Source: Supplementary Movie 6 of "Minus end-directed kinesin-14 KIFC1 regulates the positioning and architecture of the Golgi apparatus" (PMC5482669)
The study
KIFC1 is a minus end-directed microtubule motor with an N-terminal tail, a coiled-coil stalk and a C-terminal motor domain. The authors express full-length KIFC1 or separate parts of it, each fused to EGFP, in human HEK293T cells, and also reduce or remove KIFC1, to ask what it does for the Golgi.

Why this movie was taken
It is one of a set of live recordings, one per EGFP construct, made to compare where each part of KIFC1 goes and how it moves. Here the cells express the tail alone (amino acids 1-142) fused to EGFP (green, the only channel); no other structure is labelled. Cells were transiently transfected and imaged about 24 h later at 37°C on a confocal microscope (63× oil objective). Single panel, 1 s per frame for about 60 s. No clock or scale bar.

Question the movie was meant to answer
Where in the cell is the KIFC1 tail fragment found, and does it move over one minute?

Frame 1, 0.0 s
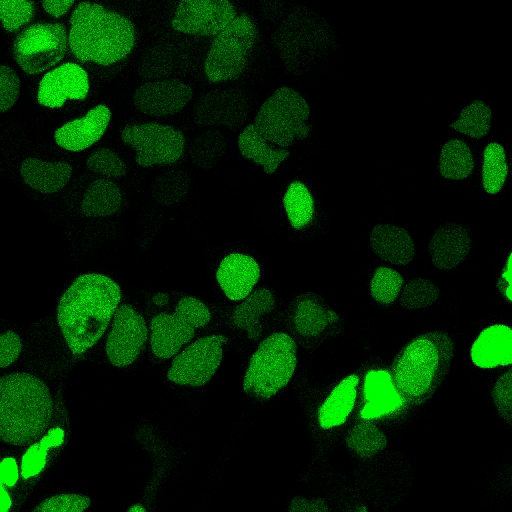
KIFC1 is a kinesin-14 that carries its load toward microtubule minus ends. Its C-terminal motor domain hydrolyses ATP and walks, the stalk pairs two chains, and the N-terminal tail supplies a second attachment: in other work it binds microtubules without ATP (PMC6037785) and carries a nuclear localization signal linked to importins (PMC6534603). That lets the full protein crosslink and slide microtubules in the spindle, and this study asks what it does for the Golgi. Here HEK293T cells make only residues 1-142 fused to EGFP, so the fragment cannot walk; any directed movement would have to come from binding to something else that moves.

At the start, the tail is concentrated in oval or lobed bodies that are almost certainly interphase nuclei, though no DNA marker confirms this. A few of them hold a rounded inner patch richer in tail, probably a nucleolus. Several cells show a faint cytoplasmic halo around the nucleus, but I see no clear filaments or compact juxtanuclear Golgi-like ribbon. At roughly 42 kDa the fusion is near the passive limit of nuclear pores, so such strong enrichment suggests active import, nuclear binding, or both. Brightness differs widely between cells, as expected from uneven plasmid uptake. One rounded cell holds a blunt, off-centre tail-rich body with a flat face against a darker, streaked compartment. It may be a nucleus pushed aside by a vacuole or, less likely, a tilted chromosome mass in mitosis.

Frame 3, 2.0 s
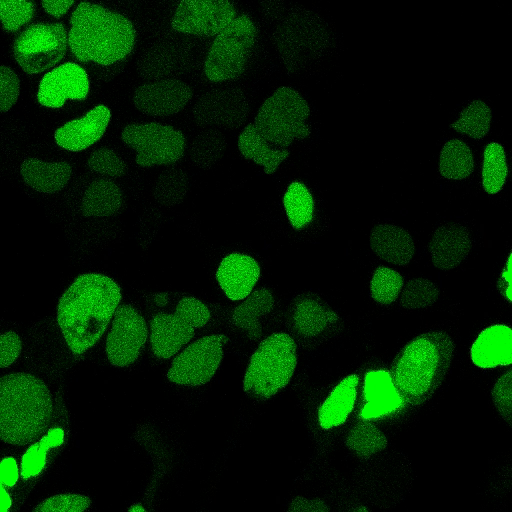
The tail stays at a steady nuclear distribution over these two seconds. Each nucleus keeps its outline and its signal relative to its neighbours, the cytoplasmic haloes stay faint, and no puncta or streams leave the nuclei. This does not mean that individual molecules are still: a freely diffusing protein of this size could cross much of a nucleus within seconds, and import balanced by leakage would leave the picture unchanged. Only bleaching or photoactivation could separate a mobile pool from one bound to chromatin.

One large cell differs from the mainly nuclear pattern, with tail filling a wide, mottled area around dark gaps, probably vacuoles or organelles that exclude it. A compact tail-rich spot with a dimmer rim lies beside the largest gap. Gap and spot both hold their places, so the fine flicker around them is detector noise and not organelle movement. The rounded cell keeps its off-centre tail-rich body in place.

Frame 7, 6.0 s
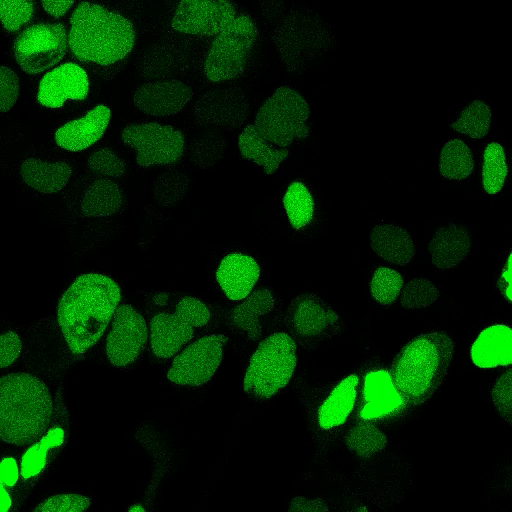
The tail stays in its nuclear distribution over these four seconds, and the large mottled cell is as still as the rest. Its signal-free gap keeps its size and place, and the tail-rich spot beside it keeps its brightness and dimmer rim. The compartments that exclude tail are therefore not visibly shifting through the section. The spot could be cytosol held between two vacuoles or tail gathered on a fixed structure; since it does not travel, it gives no evidence of motor-driven transport.

Elsewhere the nuclei keep their lobes and notches, and the rounded cell keeps its off-centre tail-rich body. A small round body beside one lobed nucleus also holds more tail than the surrounding cytoplasm. It may be a micronucleus, or a nuclear lobe joined out of plane; a micronucleus would fit retention by import or chromatin binding, but without a DNA marker this remains a guess.

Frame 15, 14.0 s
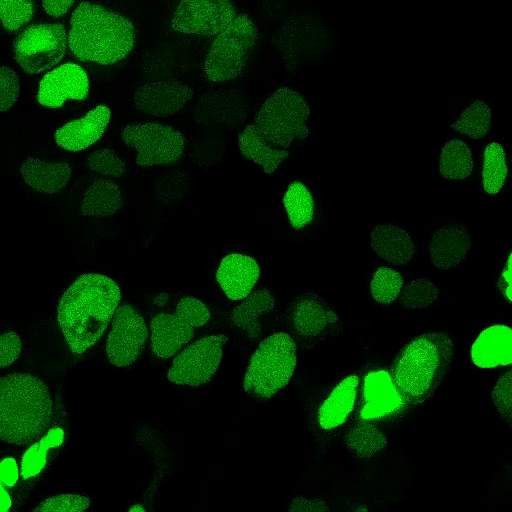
The tail stays held in the nuclei for another eight seconds with no local rearrangement that rises above noise. In the large mottled cell the signal-free gap keeps its outline, and the tail-rich spot beside it keeps its position, brightness and dimmer rim. A spot that neither moves nor fades fits a fixed pocket of cytosol between vacuoles, or tail on a stationary structure, better than a vesicle carrying the fragment along a microtubule.

Some of the weakest nuclei look slightly dimmer and smoother. This appears in scattered cells together, with no matching rise in the cytoplasm, so it is probably loss of faint detail in video encoding and does not show export. The rounded cell keeps its off-centre tail-rich body unchanged.

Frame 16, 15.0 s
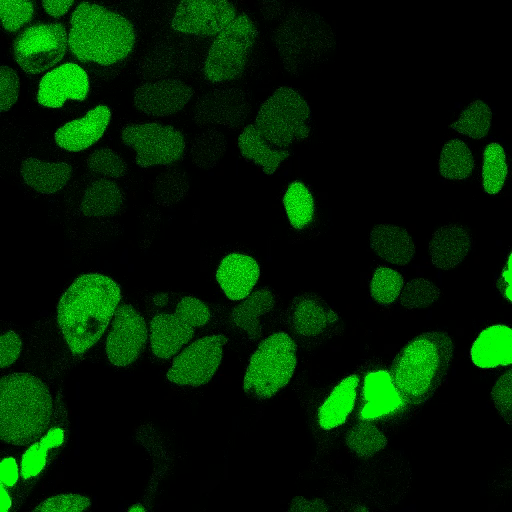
The tail does not redistribute over this second. The weakest nuclei, and the small round body beside the lobed nucleus, show their faint detail more clearly while every nucleus keeps its shape. Neither import nor new synthesis could refill so many scattered nuclei within a second, so this is an image-encoding refresh and reports no change in the tail.

The clearer faint nuclei do add something. Cells with very little tail still hold it mainly in the nucleus, as the brighter cells do, so nuclear enrichment is probably a property of the fragment, through import or nuclear binding, rather than a product of heavy overexpression. In the large mottled cell the signal-free gap stays in place, and no tail-bearing particle travels through the cytoplasm of any cell.

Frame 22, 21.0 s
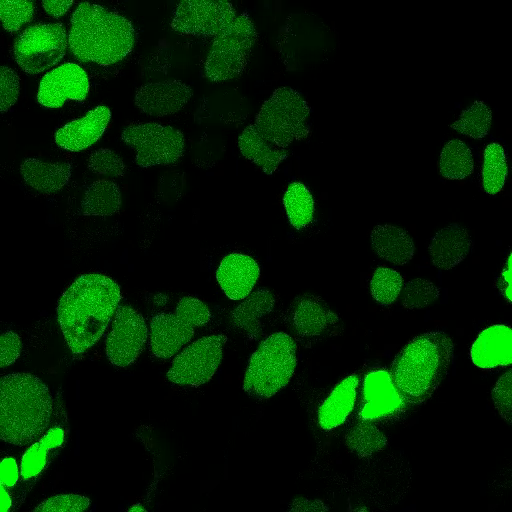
The tail stays where it was for another six seconds, held in the nuclei with no particles or streams crossing any cytoplasm. One cell shows the balance clearly, because its cytoplasm contains enough tail to be seen as a dim zone around a nucleus roughly four times brighter, and the boundary between them stays sharp. That steadiness does not prove that import is running now. Proteins near the size limit of nuclear pores usually leak across over minutes, so a gradient built earlier would barely relax in 21 seconds even without import or binding. Its existence is the stronger evidence that cells concentrate the fragment in the nucleus.

In the large mottled cell, the signal-free gap and the tail-rich spot keep their places and outlines, as they have since the start, so the structures that exclude tail there are stationary on this time scale. The rounded cell keeps its single off-centre body.

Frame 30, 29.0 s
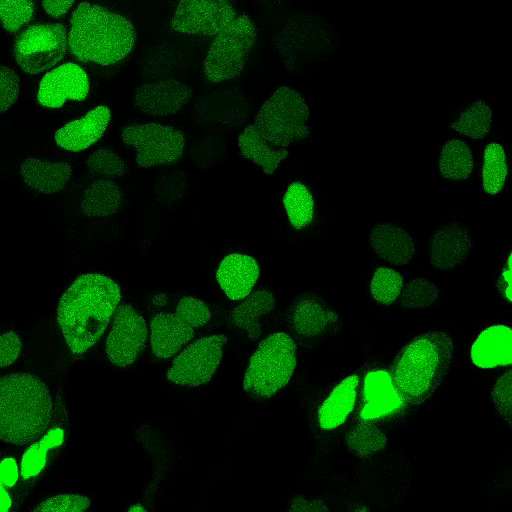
The tail still makes no net move between nucleus and cytoplasm after nearly half a minute: almost every nucleus keeps its outline and brightness, and the faint haloes neither fill nor drain. One angular nucleus in a small group of three is about 5% dimmer than at the start, which is too little to interpret yet. In other cells, microtubule motors such as dynein can carry cargo at around a micrometre per second, so a bright tail-coated vesicle could by now have crossed a nucleus-sized distance. None does, which argues against the tail riding abundantly on fast cargo, though sparse or dim particles could be missed in the cytoplasmic haze.

In the large mottled cell, the tail-rich spot remains beside the signal-free gap with the same brightness and dimmer rim. Its persistence fits a fixed pocket of cytosol or a stationary structure better than a travelling carrier. The rounded cell keeps its off-centre body undivided.

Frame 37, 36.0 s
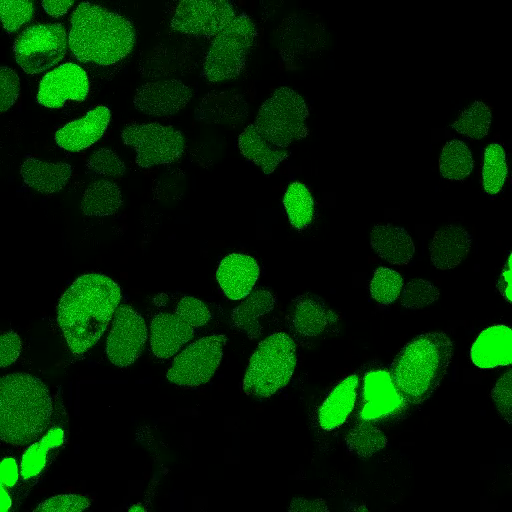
Most tail still does not shift between nucleus and cytoplasm over these seven seconds, but one nucleus is fading. The angular nucleus in the group of three has now lost about a tenth of its starting signal while its two neighbours hold theirs. General bleaching would dim all three, so this nucleus is probably slipping out of the optical section; slow leakage of tail is less likely but not excluded. Other nuclei keep their lobes and relative brightness, and no tail-bearing particle sets off through any cytoplasm.

In the large mottled cell the dark gap and tail-rich spot hold still. A thin, dim arc also curves inside this cell's upper edge and holds its place, bounding an inner area that is only modestly richer in tail than its surroundings. The arc may be the nuclear boundary, or membranes beside it that exclude tail; if so, this cell concentrates tail in its nucleus far less than its neighbours. Weak import, a leaky envelope in a stressed cell, or an envelope opened for mitosis could explain that, and one unlabelled section cannot choose between them.

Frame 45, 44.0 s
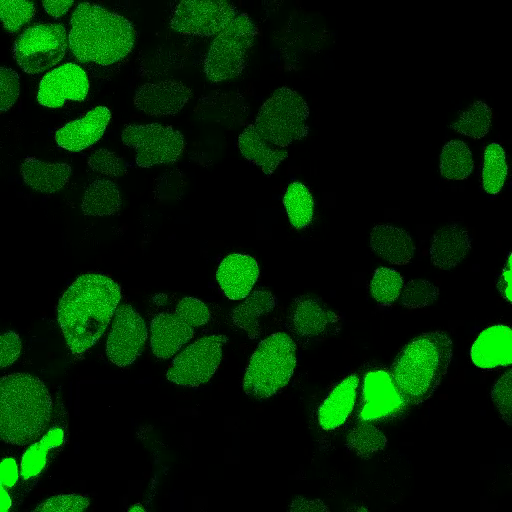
The tail keeps its nuclear distribution for another eight seconds, while the angular nucleus goes on fading to about 17% below its start. Its signal spreads slightly beyond its softening edge, but too little to account for the loss, which fits a nucleus leaving focus better than export. No tail-bearing particle crosses any cytoplasm.

Several nuclei also hold one rounded patch, present since the start, that is about a fifth to a third richer in tail than the rest. These are probably nucleoli, though unlabelled. In the recording matched by order to full-length KIFC1, nuclei instead show dark round holes, so the isolated tail may enter nucleoli that exclude the whole motor. Clusters of basic residues send other proteins there (PMC2668802), and the tail's basic localization signal might act similarly. The remaining nuclei look evenly filled, as expected of dissolved or weakly bound tail. Nuclear confinement would keep most of the fragment away from cytoplasmic microtubules and the Golgi, which may be why no Golgi-like pattern appears.

In the large mottled cell, the gap, spot and dim arc all hold their places.

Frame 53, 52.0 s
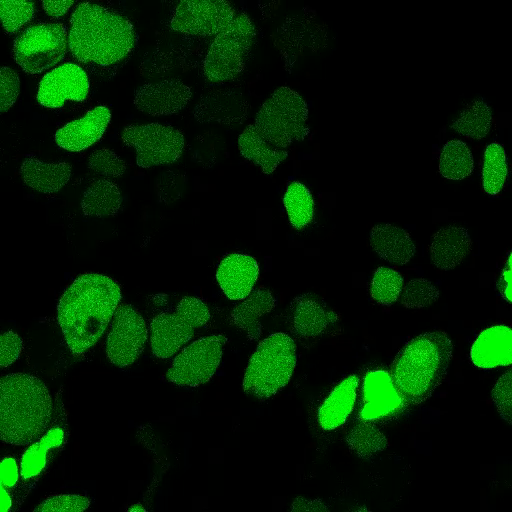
The tail remains nuclear and makes no net move toward the cytoplasm over these eight seconds. The cell with the clear dim cytoplasm keeps its sharp nuclear boundary, and no tail-bearing particle travels. The angular nucleus continues to dim, now about a fifth below its start, while its neighbours stay steady, still most simply explained by that one nucleus moving out of the section. Nearly a minute without travelling carriers argues against frequent, visible transport of the fragment, as expected of a piece with no motor domain, though it cannot exclude fast, balanced exchange of single molecules.

In the large mottled cell, the tail-rich spot has kept its place and dimmer rim beside the gap throughout. A passing pocket of cytosol is therefore unlikely; a long-lived structure is more plausible, such as tail held between, or indenting, stationary vacuoles. The rounded cell keeps its single off-centre body, so its stage remains unresolved.

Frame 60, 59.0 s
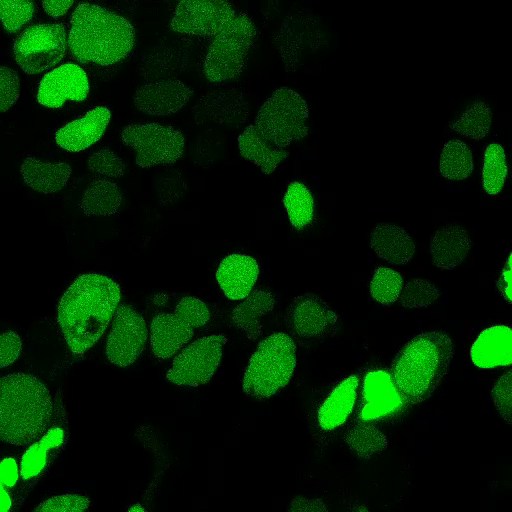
The tail ends the minute where it began, concentrated in the nuclei. Over these last seven seconds nuclei keep their shapes, and no tail-bearing particle travels. The one angular nucleus ends a little over a fifth dimmer than it began, probably through leaving focus. Measured isolated nuclei have crept by no more than about 2% of their diameter in the whole minute. The movie's answer is therefore a nuclear fragment with no visible directed movement, although single-molecule exchange could continue unseen.

The absence of a Golgi pattern needs care, because nuclear sequestration leaves little tail to test Golgi binding. The more telling cell is the one with appreciable tail in its cytoplasm: there the tail forms a diffuse zone around the nucleus, with no ribbon or filaments. Radiating filaments are plain in the recording matched to full-length KIFC1, so strong decoration of microtubules would probably have been seen. This suggests that the tail alone does not accumulate strongly on Golgi or microtubules, but weak binding could be hidden and no Golgi marker is present.

In the large mottled cell, the dark gap and adjacent spot end unchanged. The rounded cell never splits its tail-rich body, so its stage stays unresolved.

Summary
KIFC1's tail (residues 1-142) lacks the motor domain, so it cannot walk on microtubules. In HEK293T cells it concentrates in bodies that are almost certainly nuclei, though no DNA marker confirms this, and in several of them it is richer still in a rounded patch, probably a nucleolus. Import through the tail's known nuclear localization signal (PMC6534603), nuclear binding, or both probably built this gradient before 0 s. From 0 to 59 s nearly all nuclei kept their shapes and brightness, isolated nuclei crept by no more than about 2% of their diameter, and no tail-bearing particle was seen crossing any cytoplasm. The clearest change was in one angular nucleus, which lost a little over a fifth of its signal, mostly after 30 s, while its neighbours stayed steady; it probably left the optical section. The slight dimming of the weakest nuclei at 14 s, reversed at 15 s, is a video-encoding effect. In one large mottled cell, a signal-free gap and a neighbouring tail-rich spot held their places throughout. Molecules may still exchange quickly, because balanced exchange would look equally still.

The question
The tail is found mainly in nuclei, with a weaker diffuse cytoplasmic pool in some cells, and it shows no visible directed movement over one minute. The movie answers location fairly clearly: the frames at 0, 21 and 59 s show the same nuclei filled, although nuclear identity rests on shape. It answers movement only partly. Comparing 0, 14, 21, 44 and 59 s shows no nucleus-to-cytoplasm redistribution or travelling carriers, but dim particles and single-molecule exchange would be missed. The cell with clear cytoplasmic tail, roughly four times brighter in its nucleus, shows no Golgi-like ribbon or filaments. Radiating filaments are plain in the recording matched by order to full-length KIFC1, so strong microtubule decoration would probably have been seen. Without a Golgi marker weak binding cannot be excluded. The construct's identity is itself inferred from file order.

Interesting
First, the tail enriches in nucleolus-like patches, whereas nuclei in the recording matched to full-length KIFC1 show dark round holes. The isolated tail may enter nucleoli through its basic residues, as in ribosomal protein L22 (PMC2668802). My confidence is moderate; a nucleolar marker, and mutation of the basic residues, would test this.

Second, two cells depart from the simple pattern. One rounded cell holds a blunt, off-centre tail-rich body flattened against a dark, streaked compartment; it is thick for an edge-on metaphase plate, so a displaced nucleus is likelier than mitosis. The large mottled cell concentrates tail only modestly inside a dim arc, perhaps because import is weak or its envelope leaks. My confidence is low; DNA, tubulin, lamin and viability markers with a z-stack would help.

Third, faint and bright cells share the nuclear pattern, so enrichment is probably intrinsic to the tail rather than an overexpression effect. I am moderately confident. Mutating the localization signal or blocking importin would test import, while photobleaching would separate bound from mobile tail. A mutant kept in the cytoplasm would give a fairer test of Golgi binding.

